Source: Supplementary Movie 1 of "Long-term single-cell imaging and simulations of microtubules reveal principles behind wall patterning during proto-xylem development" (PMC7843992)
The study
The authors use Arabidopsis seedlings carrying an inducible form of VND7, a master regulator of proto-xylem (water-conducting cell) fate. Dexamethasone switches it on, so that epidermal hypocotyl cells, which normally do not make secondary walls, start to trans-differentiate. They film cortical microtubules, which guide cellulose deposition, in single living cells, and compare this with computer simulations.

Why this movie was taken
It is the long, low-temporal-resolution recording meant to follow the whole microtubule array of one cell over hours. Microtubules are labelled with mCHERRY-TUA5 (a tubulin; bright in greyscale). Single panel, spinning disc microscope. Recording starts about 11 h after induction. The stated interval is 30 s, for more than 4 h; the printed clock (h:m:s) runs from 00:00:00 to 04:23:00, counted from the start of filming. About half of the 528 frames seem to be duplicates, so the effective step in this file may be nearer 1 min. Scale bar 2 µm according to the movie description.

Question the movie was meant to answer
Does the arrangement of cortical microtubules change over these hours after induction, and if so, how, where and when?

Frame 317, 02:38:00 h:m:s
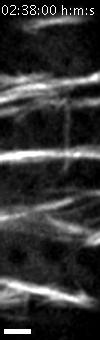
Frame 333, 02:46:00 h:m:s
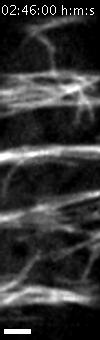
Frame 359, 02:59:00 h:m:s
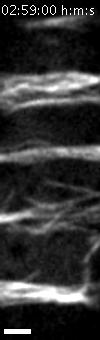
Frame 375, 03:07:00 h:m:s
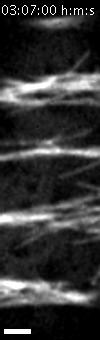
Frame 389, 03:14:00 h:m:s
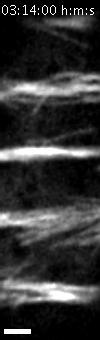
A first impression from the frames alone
Two separate pattern defects are repaired in the same hour. Seen: between about 02:18 and 03:30 the surplus second band converges on and joins the upper band, the mid-cell band loses signal on one side and recovers, and the wedge comes apart and becomes band-like. These sites are micrometres apart and had been fairly stable for about an hour, apart from fluctuating polymer content. Afterwards all four positions hold. The notes describe these as local, asynchronous events. Inference: one cell-wide change, such as higher severing or turnover, a nucleation shift or a new stage of the VND7 programme, may loosen the array so that misplaced bundles can be corrected. Coincidence is possible in one cell.

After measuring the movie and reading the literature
Two band mergers overlap; shared loosening not shown
In one plant cell becoming a water-conducting cell, two badly spaced pairs of microtubule bands merge over overlapping periods, as the published paper already marks, but microtubule turnover clearly rose at only two of four band sites and fell at one, so a cell-wide loosening is not shown.

In one hypocotyl cell forced towards proto-xylem fate, a disordered microtubule array sorts into bands but leaves two faults: a surplus band beneath the upper band, and an oblique V lower down. The first reader proposed that both are repaired in one hour because the whole array loosens.

First, what could not be tested. The movie has no marker for severing, nucleation or ROP domains, so cause is open. My synchrony test, though null (p 0.40-0.80), would detect a doubled turnover only 12-17% of the time, so it excludes nothing.

The repairs are real at both sites. The upper pair, 28-34 pixels apart before 02:18, closes in six of six strips; its interior and the open side of the V fill over the same period. Ramps overlap broadly, about 112-236 and 100-224 min. But much of the pair had been converging for an hour, and the V keeps a sub-bundle to about 240 min. Two ramps this slow, placed at random, would have midpoints within 20 min in 35% of cases.

Turnover is mixed. Early in the window it rises clearly at two of four sites: the upper pair (log2 +0.57) and, against my reading, the mid band (+0.70), which has no defect. The V is inconclusive (+0.20, interval spanning zero) and the bottom band falls (-0.52). Peaks are spread over 145-175 min. So a uniform rise is contradicted by one site in four; a partial one remains possible. Focus is an unlikely cause: the one real jump, at frame 421, comes at the end.

Four other cells give limited help. Cell 4 resolves two neighbouring sites between about 2:30 and 4:30, with higher turnover at 3:00 only in its top quarter. Cell 3's wedge reopens, cell 1 keeps a V, and cell 2 has no clear case. These are judged by eye at 30-min spacing.

The paper already has the core. Fig. 1a,b is this cell, and its kymograph carries two asterisks, one per site, at the same time. The text describes bands shifting, merging and then staying evenly spaced.

I judge overlapping local readjustment most likely (0.65), partial shared loosening 0.15, a shared cue without turnover 0.15, artefact 0.05. One weak lead: published gap/band ratios are low during remodelling in cells 4 and 3, but not consistently in cells 1 and 2.

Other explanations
1. Loosening shared by much of the cell (severing, nucleation, VND7 stage): about 0.15. For: 2 of 4 sites rise clearly near 02:18-02:42, one of them defect-free. Against: bottom band falls significantly, wedge rise not distinguishable from zero, peaks staggered over 30 min. A uniform rise in all bands is contradicted; a partial one is not excluded. 
2. A cell-wide cue without raised turnover, such as a changing band-gap prepattern: about 0.15. For: both sites narrow together and the bottom array compacts from 112-130 min. Against: cell 1 keeps a V to the end and cell 3's wedge reopens. Not testable here. 
3. Focus, drift or processing: about 0.05. A real jump exists but only at frame 421, and the bottom band does not decorrelate. 
4. Whole-cell compression: not measured separately; the mid band stays near y 150 while neighbours shift.

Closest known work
PMC7843992 (source, opened): same cell, same two mergers marked at one time point. Left over: a per-site turnover measurement, which is mixed. PMC11811878 (opened, keyword passages): protoxylem simulations with predefined bands; no merging passage found. PMC10901209 (opened, passages): ROP models where clusters compete or coexist at regular spacing; theory only, no merging of microtubule bands seen in the passages. PMC9065968 (opened, passages): wall-pattern review; no band-merging passage found. Higa et al. 2024 (MIDD1 and wall spacing): seen as a citation only, not opened.

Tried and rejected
Uniform cell-wide turnover rise: contradicted by 1 of 4 sites (bottom). Synchrony permutation tests: null but power only 5-17%, so not used as evidence against. Duplicate frames: none, contrary to the background note. Splice or focus as cause: rejected. Mid-band one-sided loss as a special event: equal swings elsewhere. Valley depth as wedge merge time: confounded by a new lower sub-bundle. Left-to-right closing order: inconsistent in the upper pair. 30-s decorrelation of dim gaps: noise-dominated.

